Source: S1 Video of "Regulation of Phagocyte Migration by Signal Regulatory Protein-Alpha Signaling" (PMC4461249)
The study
The authors compare neutrophils and macrophages from wild-type mice and from mice whose SIRPα lacks its cytoplasmic tail (SIRPαΔcyt), so that the receptor cannot signal through it. They study how these cells move in living mice and in several culture assays.

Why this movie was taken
It is part of the transendothelial migration assay. A confluent layer of mouse brain endothelial cells (bEnd5), activated with TNFα for 3 h, lines a flow chamber. Bone marrow-derived neutrophils are flown over it for 5 min, left to rest for 5 min, then put under flow again for 20 min according to the caption (the methods say 30 min). Left panel: wild-type neutrophils; right panel: SIRPα mutant neutrophils. Phase contrast, no fluorescent marker; the authors count a neutrophil as transmigrated when it is no longer phase-bright. The printed clock runs from 00:00 to 30:40, read as min:s. No scale bar is given.

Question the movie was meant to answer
How do wild-type and mutant neutrophils behave on the endothelial layer, and do they differ in adhesion, movement or crossing?

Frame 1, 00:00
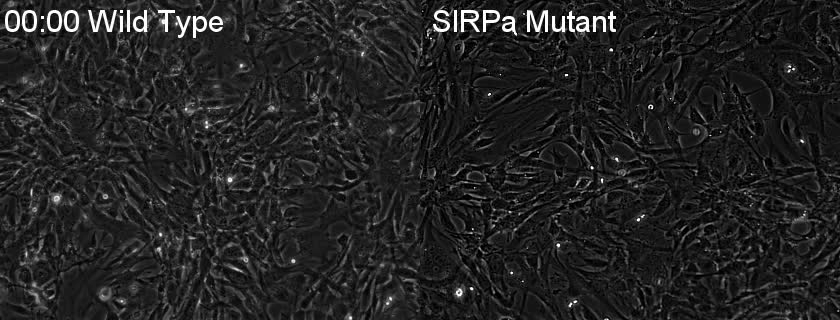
The two chambers hold model vessel walls that already carry some twenty phase-bright bodies each. In both panels, spindle-shaped bEnd5 cells pack into swirling, interlocking bundles around flatter, broader areas, as expected of a confluent brain endothelial layer. In other work, TNFα makes such endothelium display selectins, ICAM-1 and VCAM-1 over a few hours. Flowing neutrophils are slowed by selectins, arrest when their β2 integrins (LFA-1, Mac-1) bind ICAM-1, then polarise, crawl to an exit site and squeeze beneath the layer. A rounded neutrophil on top is phase-bright; once spread thin under the endothelium it turns dark, which is the basis of the authors' count and of similar assays (PMC7888707).

SIRPα on the neutrophil binds CD47, which endothelial cells carry, and its cytoplasmic tail recruits the phosphatases SHP-1 and SHP-2 (PMC7581795). In the mutant that tail is missing while the endothelium is unmodified, so a difference in arrest, crawling or crossing would point to the neutrophil's own signalling.

Most of the compact bright bodies are the size of neutrophils and probably are early arrivals; the ring-like ones are out of focus, perhaps still above the layer, and the few larger haloed ones may be rounded, dying endothelial cells. They set a starting level for judging adhesion, and the mutant panel's crisper contrast could make its bright cells easier to count.

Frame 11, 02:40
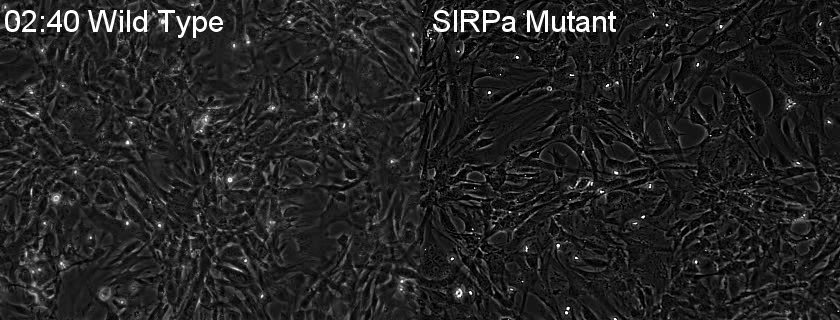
Neutrophils are sitting on the activated endothelium in both chambers, and fast flow is only now reaching them. Compact phase-bright cells rise in number during the first minute and then level off at roughly 35 to 45 on each layer, some in loose groups, while the bEnd5 layer itself barely changes. The ring-like bodies of the first frame, probably cells above the focal plane, are gone or replaced by sharp bright ones, as if they have settled or been swept on. The large haloed body that never moves on the wild-type layer is more likely a rounded endothelial cell.

Until 02:20 about three quarters or more of the cells keep their patch from one 20 s step to the next, with small shifts and slightly elongated outlines. That suggests integrin-mediated arrest, or simply quiet settling, since almost no smeared cells cross the field. Many mutant cells, including one cluster, shift in even steps along one axis, while more wild-type cells edge the opposite way, so weak, unequal flow may move them. At 02:40 the first smeared cells pass over the wild-type layer and more than half of its bright cells are lost within 20 s, so much of that early attachment was weak. Loss of the SIRPα tail does not prevent attachment. One wild-type cell beside a straight endothelial ridge is replaced by a small dark patch at 02:40, too briefly to call crossing.

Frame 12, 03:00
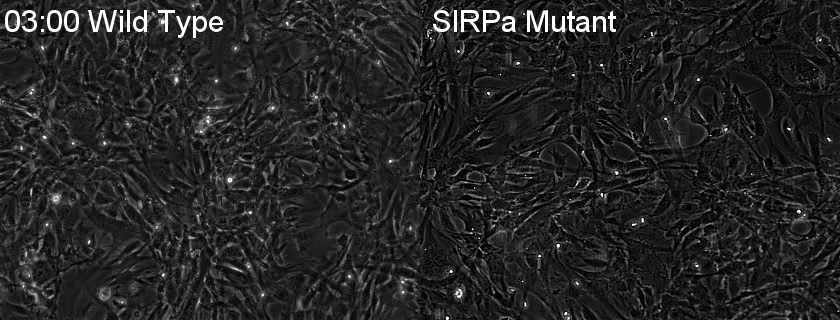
Fast, cell-laden flow has now reached both endothelial layers and is testing every attachment. Dozens of smeared neutrophils streak overhead in each chamber, where almost none passed before 02:40. The mutant layer pays for this at once: about half of its phase-bright cells leave within 20 s, including a pair, while new ones turn up elsewhere. On the wild-type layer, which had its large loss a step earlier, about seven in ten now keep their place. Cells that leave were probably settled loosely or held by short-lived selectin tethers; crossing is an unlikely explanation, because it usually takes minutes and hardly any dark, flattened body is visible where they sat.

The cells that stay move by no more than about a cell length, and one wild-type cell becomes elongated, consistent with integrin-mediated arrest and the start of polarisation. Mutant cells, including a close pair, likewise stay almost in place, so firm holding does not require the SIRPα tail. The two chambers lose cells one step apart, probably because their flow or delivery began at slightly different moments, and with this much turnover a single-frame count cannot separate the genotypes.

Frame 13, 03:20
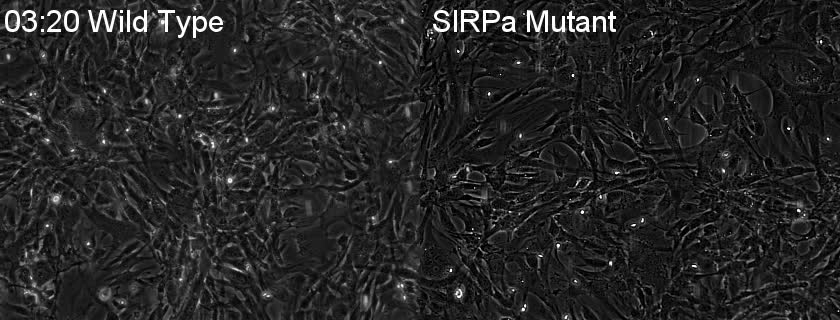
Dense delivery continues over both layers, and the mutant cells that survived the first wash now hold firmly while wild-type cells still exchange. On the mutant layer nearly nine in ten phase-bright cells, including many singles and the close pair, keep their place over 20 s among a few newcomers. On the wild-type layer only about half do; the rest are lost and replaced by a slightly larger number landing on nearby patches. Tethers seem to be converting to integrin-mediated arrest, with or without the SIRPα tail, though one step with unmatched delivery cannot show that the mutant converts better.

Two wild-type cells appear to have shifted one to two diameters along the same axis as the smeared cells passing overhead, probably the flow axis. That suggests slow rolling or drag more than directed crawling, although replacement by another cell is possible at this interval. The bright wild-type group has rearranged, losing some members, and one holding cell looks rounder, so it has not polarised stably. No cell has convincingly darkened and spread beneath the endothelium.

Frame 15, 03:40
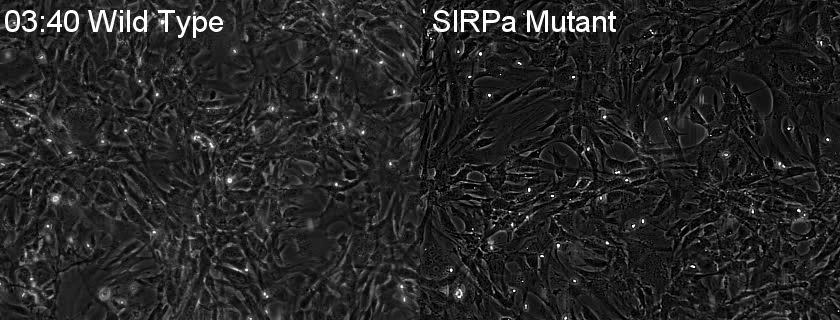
Landing now outpaces loss on the mutant layer, where the number of phase-bright neutrophils rises by about a third in 20 s, while on the wild-type layer landings and losses nearly cancel. About two thirds of wild-type cells keep their position to within about a cell diameter, as expected of integrin-mediated arrest, and two of these are slightly elongated, perhaps starting to polarise. Others are still only tethered: one member of a pair and several neighbours have left, while newcomers occupy nearby patches. Smeared cells still pass above both layers, so delivery continues.

Many mutant singles hold, and the close pair stays attached, its members slightly farther apart, which rules out a fixed aggregate and may reflect small independent movements. Newcomers settle along the central endothelial bundles. Unknown delivery density and crisper phase contrast could explain the larger mutant gain, so it is not yet evidence that the SIRPα tail restrains adhesion.

On the wild-type layer a sharply dark body, larger than the bright cells, now lies beside a straight endothelial ridge where a blurred bright cell was seen 20 s earlier. It may be a neutrophil flattened on or under the endothelium, or a gap in the layer; one frame cannot separate these.

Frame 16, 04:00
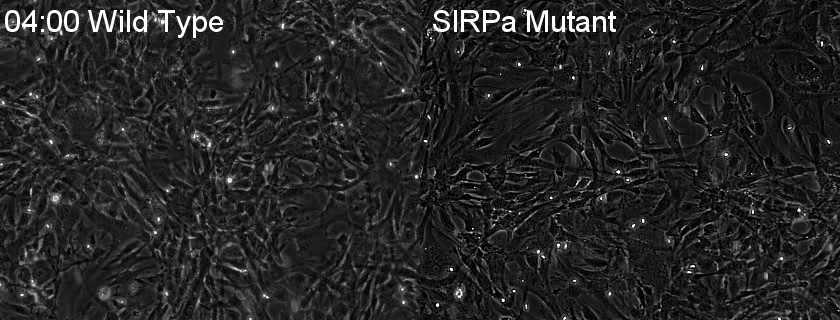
Accumulation has stalled on the wild-type layer, where neutrophil release now exceeds capture: bright cells fall from about 43 to 38 within 20 s. In one area several compact cells have left and only a few have landed, while three neighbours keep their places. This split fits a mixed population: some neutrophils probably held by engaged β2 integrins, others on short-lived selectin bonds that flow can break. One bright cell near the edge of that area may have moved about two diameters, as in slow rolling, but replacement is equally possible.

Mutant neutrophils turn over just as fast, with about six in ten holding on each layer, but there landings balance losses. The close pair and many singles hold, so arrest remains stable without the SIRPα tail. One interval cannot establish a difference in retention.

Two wild-type cells have lost much of their brightness, one leaving only granular endothelial texture, which detachment or replacement explains better than crossing. The dark body beside the straight endothelial ridge is different: it persists through this step with a sharp outline, as a spread neutrophil or an endothelial gap would.

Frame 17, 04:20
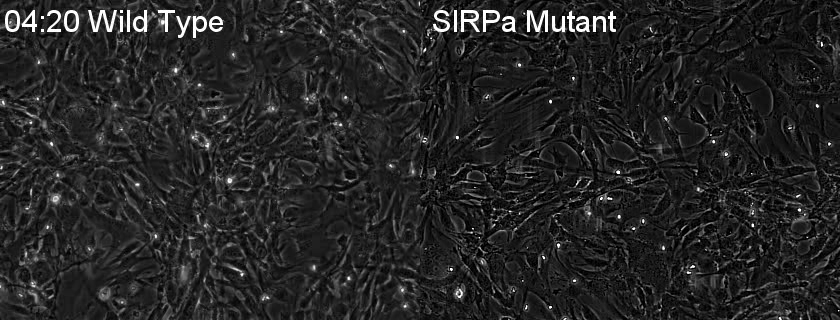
Capture and release are close to balanced on the wild-type layer, so its total stays near 38 although individual cells keep changing. Around the central bEnd5 bundles at least two compact neutrophils have left within 20 s, while several bright cells have appeared where there were none. Without an intermediate view, a roll over several diameters cannot be told from a new landing. About two thirds of the layer's bright cells hold their places. A bright round one has not moved at all and may be a firmly arrested neutrophil or a rounded endothelial cell.

One wild-type neutrophil has nearly kept its place but become dimmer and narrower; it may be spreading or being replaced. The dark body beside the straight ridge has changed outline but remains, now for 40 s, so it is not a passing shadow.

On the mutant layer the close pair and many singles hold, again showing that stable arrest does not need SIRPα-tail signalling, but losses exceed landings in this step and slightly fewer mutant than wild-type cells stay put. Retention therefore does not favour the mutant.

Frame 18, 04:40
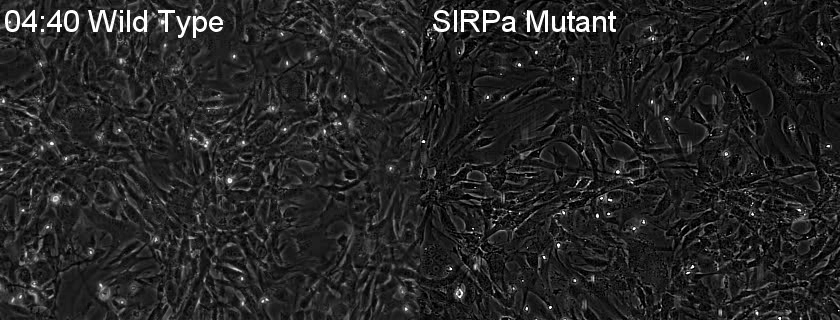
Neutrophil exchange continues on both layers: on the wild-type layer roughly four in ten bright cells leave within 20 s and slightly fewer occupy new places, while on the mutant layer landings again exceed losses. Weak selectin tethers breaking under flow would explain the departures; where most of these cells sat, only ordinary endothelial texture remains, so crossing is unlikely for them. Streaked cells passing overhead show that delivery continues.

A stable subset persists, presumably held by β2 integrins. One wild-type neutrophil beside a bEnd5 spindle has not moved, the cells in a bright group keep their places, and another near the layer's edge is slightly elongated. On the mutant layer, the close pair and many singles hold.

The dark body on the wild-type layer now has a small phase-bright cell at its edge and has shrunk. A neutrophil that had flattened, or pushed partly under the endothelium, may be rounding up again; a newcomer landing beside an endothelial gap would look the same. Either reading runs opposite to completed transmigration.

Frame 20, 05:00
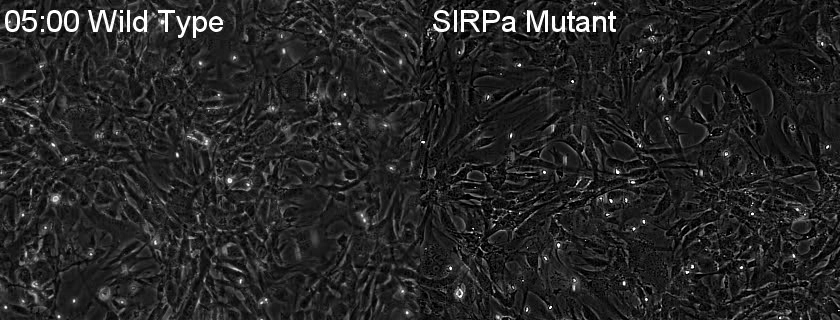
Neutrophils are still being delivered under flow at the nominal end of the 5 min perfusion: smeared cells pass above both endothelial layers, so the rest phase has not visibly begun. The mutant layer shows the split between weak tethers and firm arrest most clearly. New phase-bright cells sit beside a central bEnd5 bundle and on a flat area nearby. In one small group of four, one cell has gone, another has dimmed, two hold almost in place, and a new one lies close by. The long-held pair and two single cells below the bundle have barely moved, consistent with integrin-mediated arrest without the SIRPα tail.

Wild-type neutrophils also turn over, with landings on previously empty patches and losses near the layer's edge, while several single cells hold. The bright group there now looks more drawn out, perhaps from members elongating or being exchanged.

The dimmed mutant cell has no dark spread outline, so detachment or a change in height is likelier than crossing. The coming pause should test which contacts mature once shear stops.

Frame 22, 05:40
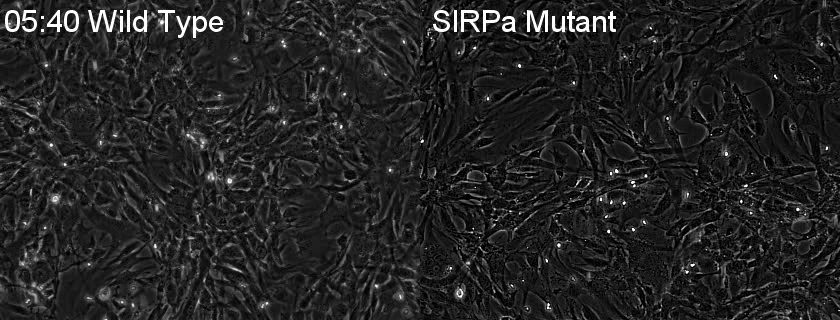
Both endothelial layers are still receiving neutrophils, and around the central bEnd5 bundle the mutant cells show sustained arrest with a small local gain. About a dozen phase-bright mutant neutrophils hold there through the 40 s, while only two or so leave. Newcomers land beside cells already there, one making a new close pair and another settling next to a held single. Across the whole mutant layer, however, landings and losses roughly cancel. Two mutant cells creep steadily by less than a diameter, as expected of integrin-anchored cells starting to crawl, although drag is possible; the widely spaced pair barely moves. Arrested neutrophils can capture others through PSGL-1 and L-selectin, but a locally sticky endothelial patch explains this clustering equally well.

Wild-type neutrophils also split between holding and exchange, their total staying near 40: several singles and the bright group stay, a new cell appears beside a fixed one, and a pair downstream is lost.

Blurred, streaked cells persist but are clearly sparser by 05:40, perhaps because delivery is ending. One mutant cell is dimmer and ringed, without a dark spread outline, so crossing is not shown. The genotypes remain inseparable by eye.

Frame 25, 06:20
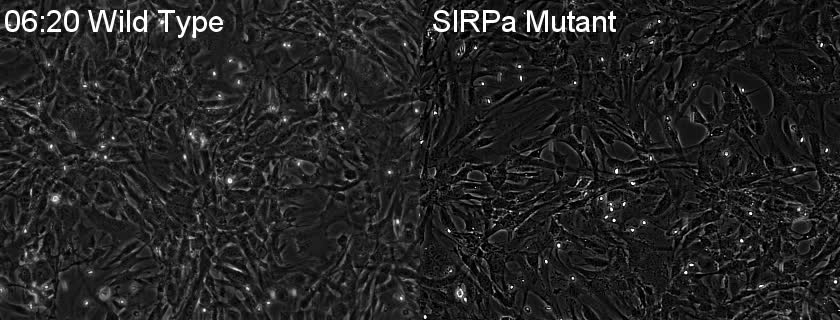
Both endothelial layers reach their fullest load of neutrophils, even though delivery is thinning. Phase-bright cells rise to about 46 on the wild-type and nearly 60 on the mutant layer around 06:00 to 06:20, while streaked cells still pass but are roughly half as frequent as at 05:00. Fewer cells overhead and more on the layer fits slower flow letting more of them settle, though lingering suspension is equally possible.

Around the central mutant bundle, a firmly held core persists: the widely spaced pair, the two cells above it and several singles stay within about a diameter. Other cells leave within 20 s, and the newly formed close pair is down to one member, while at least two newcomers have landed among the held cells. About a third of bright cells on each layer still change per step, so reversible tethers around an integrin-anchored core probably explain this.

Wild-type neutrophils show the same mixture, with several arrivals, a bright cell lost beside a fixed one, and the bright group still held. One wild-type cell held since before 02:00 gives way to a small dark body at 06:00, which shifts along a spindle edge, a possible early crossing. One mutant cell beside a spindle is dim and ringed, but it appeared recently, so landing is likelier. No genotype difference is clear.

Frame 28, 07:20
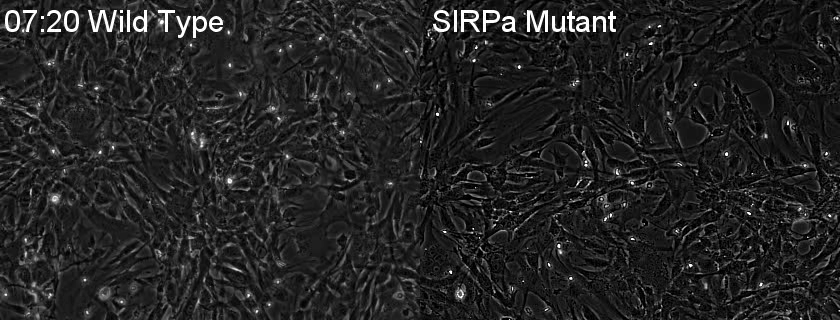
Neutrophils of both genotypes are now holding to the endothelium instead of mainly exchanging. New landings drop from about fourteen to four or five per 20 s on the wild-type layer, and by 07:00 to 07:20 more than four in five bright cells keep their place on each layer. Both totals fall from their peak as loose cells leave without replacement. Most wild-type cells that creep do so in one direction along the streak axis, and some become elongated or asymmetric. That fits polarised crawling on engaged β2 integrins biased by flow, or drag; sideways steps are few.

The first clear bright-to-dark changes now appear in both genotypes. The wild-type cell beside the straight endothelial ridge is bright at 07:00 and a flat dark body in the same place at 07:20. On the mutant layer, a long-held cell on flat endothelium near the central bundle does likewise at 07:00 to 07:20. Loss of brightness with a dark outline left in place is what crossing should look like; spreading into an endothelial gap would look similar. The wild-type site was also dark around 04:00, then bright again, so the change need not be final.

Streaked cells become sparse, so shear may be falling toward the rest phase, which would also spare weak tethers. Arrest is sustained in both genotypes.

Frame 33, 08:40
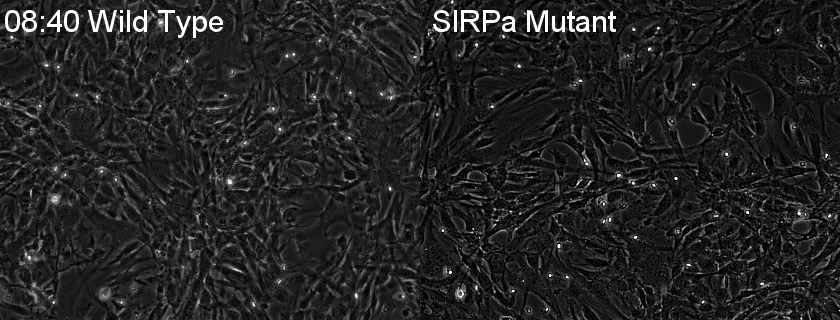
Wild-type neutrophils are being sorted into loose and firmly held cells, and they now move more than the mutant ones. The long-lived bright wild-type group slides as a unit by 08:00 and is gone by 08:20, so it was probably a weakly anchored clump. Most wild-type cells followed across this interval shift gradually along the same direction, about three times as far as mutant cells, most of which hardly shift. One jumps about two diameters, elongates, then settles beside another cell. This fits crawling on engaged integrins biased or assisted by drag, and the shorter mutant paths could mean firmer anchoring or weaker shear in that chamber. A few smeared cells still pass over both layers, so rest has not clearly begun.

The dark bodies of 07:20 separate. The wild-type one stays dark until 08:20, but at 08:40 a bright cell sits at its end and the dark part shrinks, as if the neutrophil is rounding up again. The mutant one remains dark throughout and creeps slightly, a better crossing candidate. Another wild-type cell turns dim and crescent-like at 08:40, perhaps spreading.

Most mutant singles hold, with a few losses and landings, so tailless SIRPα still permits stable arrest.

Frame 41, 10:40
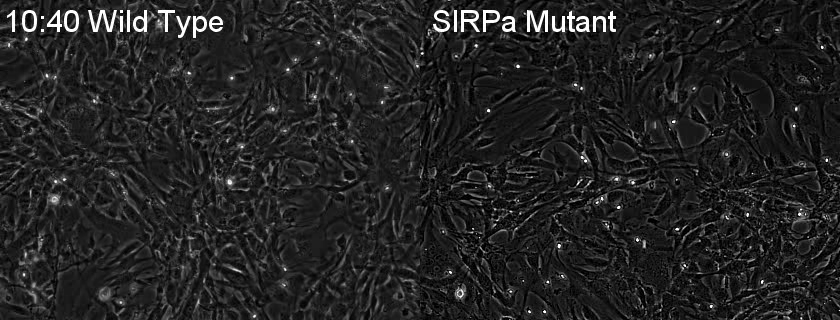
The wild-type layer is losing attached neutrophils without replacement while the mutant layer keeps its own: bright cells fall to about 26 on the wild-type layer, from 38 at 07:20, but stay near 40 on the mutant one. Several lower wild-type cells vanish within one step, leaving no dark outline, so release explains most of this better than crossing. Those that remain keep creeping along one direction, farther than mutant cells do; a close upper pair separates and shifts.

Mutant cells supply stronger crossing candidates. The cell that turned dark on flat endothelium near the central bundle at about 07:00 is still dark at 10:40, more than three minutes later. A long-held single keeps its place with a dark ring from 10:20 and is mostly dark at 10:40, too recently to judge. Beside the bundle, another fades from 08:40 to a dark-ringed body by 10:00, and one member of the pair below dims from 09:40. A nearby dim cell instead becomes bright again by 10:00, so dimming alone is not commitment. On the wild-type layer the cell beside the straight ridge also turns dark again at 10:40.

Broad smears still cross the mutant layer, so no quiet rest phase is evident there. The darkening mutant cells suggest that the SIRPα tail is dispensable for crossing, but say nothing about its rate.

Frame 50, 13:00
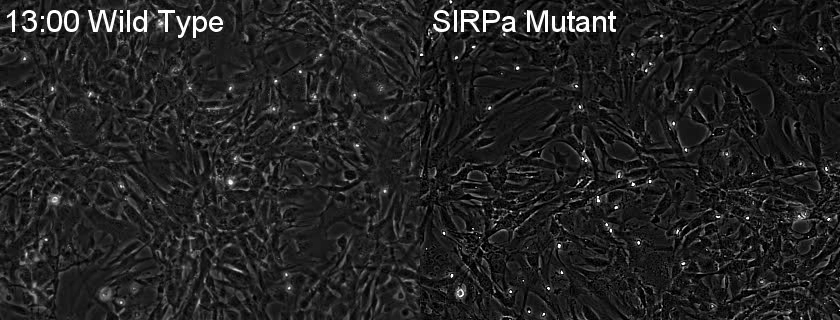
Wild-type neutrophils crawl steadily over the endothelium, while most mutant neutrophils stay close to where they arrested. Wild-type cells shift nearly four times as far as mutant ones over this interval, mostly in one direction along the flow axis. One of a close wild-type pair slips round its partner; by 12:20 they have merged into one elongated body, which keeps creeping the same way. Another advances along a bEnd5 spindle, brightening and dimming as it goes. On the mutant layer, an upper pair separates: one cell stays put while the other moves several diameters in small steps. So mutants can crawl, but few do so far. Uneven, stepwise movement fits polarised crawling on β2 integrins, with drag contributing.

Mutant crossing now looks probable. The long-held single that darkened at 10:40 becomes a wholly dark body at 11:00 and then creeps, still dark, through 13:00. The mutant cell dark since about 07:00 remains so, and a third, beside a spindle, has turned dark by 12:40. On the wild-type layer, the cell beside the straight ridge is dark again from 10:40 to 13:00. Another wild-type cell dims at 11:40 and is bright again by 13:00, so partial dimming is often reversible.

Broad smears pass over the mutant layer until about 12:40, then become rare; whether flow has stopped is unclear. Wild-type bright cells have fallen to about 20, the mutant total hardly at all.

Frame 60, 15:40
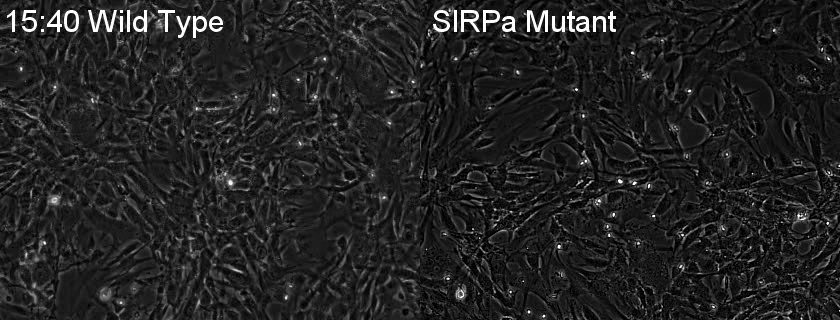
Exchange has given way to crawling on the wild-type endothelium: nearly every neutrophil I can follow is kept for the whole interval, displaced in small steps, with no clear landings among them. One advances about three diameters toward a neighbour that stays fixed, another travels as far before elongating, and several creep by about a diameter, most in roughly the same direction. Such unequal speeds suggest polarised cells gripping and releasing through β2 integrins, with residual flow or drag a possible bias. Mutant cells again move less than half as far.

The cell on the wild-type spindle turns granular by 15:00, shifts quickly along the bEnd5 edge, and is a dim ring by 15:40, probably flattening. Another stays bright until 15:00, then fades in place and is gone by 15:40; crossing or release fits.

The dark mutant cells now differ in fate. The one near the central bundle, dark for over seven minutes, shows a bright edge at 14:40 to 15:00 and is compact and bright soon after, so it had either spread on top or come back from beneath. A second, which darkened at 10:40, narrows and blends into the endothelium, as a cell crawling underneath might. The third stays dark beside its spindle. Other mutant cells hold or rearrange, three forming a row on the central bundle. Darkness alone is therefore not proof of a completed crossing.

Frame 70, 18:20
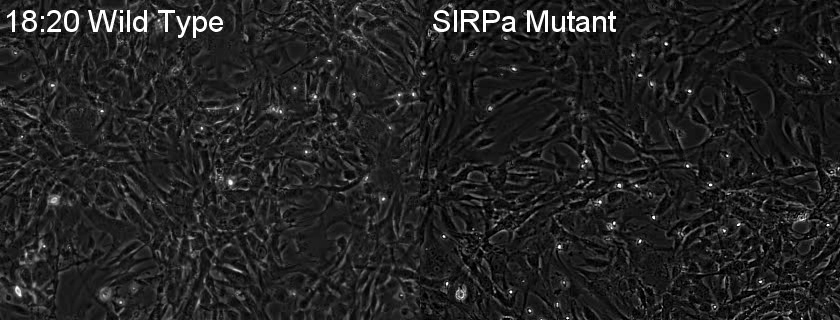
Attached neutrophils of both genotypes keep their grip, and wild-type cells still travel farther. A few streaked cells pass over the mutant layer at 16:20, 17:40 and 18:00. They show that some flow is acting on it, but they are too few and scattered to mark when the second flow period began. Most mutant singles nearby hold, so their adhesion, presumably through β2 integrins, resists this shear without the SIRPα tail. One creeps steadily along the streak axis, by crawling or drag.

Two mutant neutrophils fade almost in place, one slowly to a granular patch beside a flat bEnd5 area, the other from about 17:40; small focus loss on that panel makes such dimming weaker evidence. Two neighbouring dim, ringed cells instead become compact and bright by 17:00 and stay attached. One of them had been fully dark for more than seven minutes, so even a sharp dark outline can be reversed, by rounding up or by re-emerging from beneath. Reverse transendothelial migration is known in inflamed mouse venules (PMC4504024). The mutant cell beside a spindle stays dark until about 16:40 and then blends into the layer without brightening, which favours crossing for that one.

Wild-type neutrophils shift unequally but mainly one way: an upper pair closes into a tight group and another cell advances a diameter or two while a neighbour stays fixed.

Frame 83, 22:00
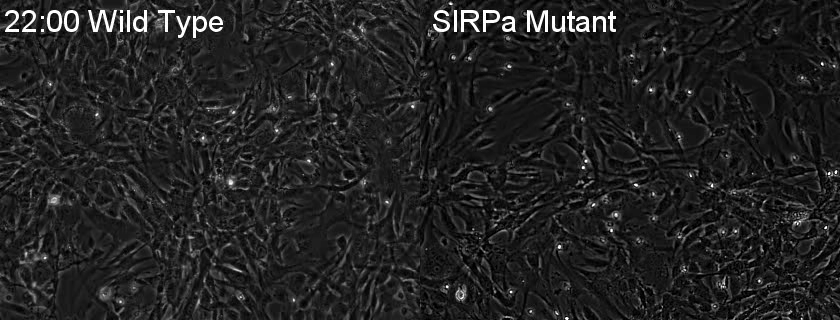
Wild-type neutrophils are still crawling mainly in one direction along the flow axis, at unequal speeds and with small sideways detours. Beside the granular endothelial patch, one barely moves until 19:20, when it briefly elongates; by 22:00 it has travelled about three diameters and is compact again. Others advance one to two diameters, some veering to either side, and a few hardly shift, but none travels clearly against the rest. Such variable paths fit polarised crawling on β2 integrins, while the shared direction leaves flow guidance or drag open. Mutant cells move about a third as far.

Several bright wild-type cells disappear or fade, and the bright total drops from about 23 to 13. Part of this is temporary: several dim together near 21:20, as a brief focus shift would cause, and some recover by 22:00. Two leave dark bodies in their place, one at the layer's edge from 19:20 and one from 20:40, better crossing candidates than cells that simply vanish. A large bright body at the layer's edge, gone by 19:00, was more likely swept away.

Many mutant neutrophils stay bright and attached. One on flat endothelium, long held, turns wholly dark at 20:40 and creeps as a dark body to 22:00, the clearest crossing sequence so far and without the SIRPα tail. Release and focus prevent reading the wild-type drop as faster crossing.

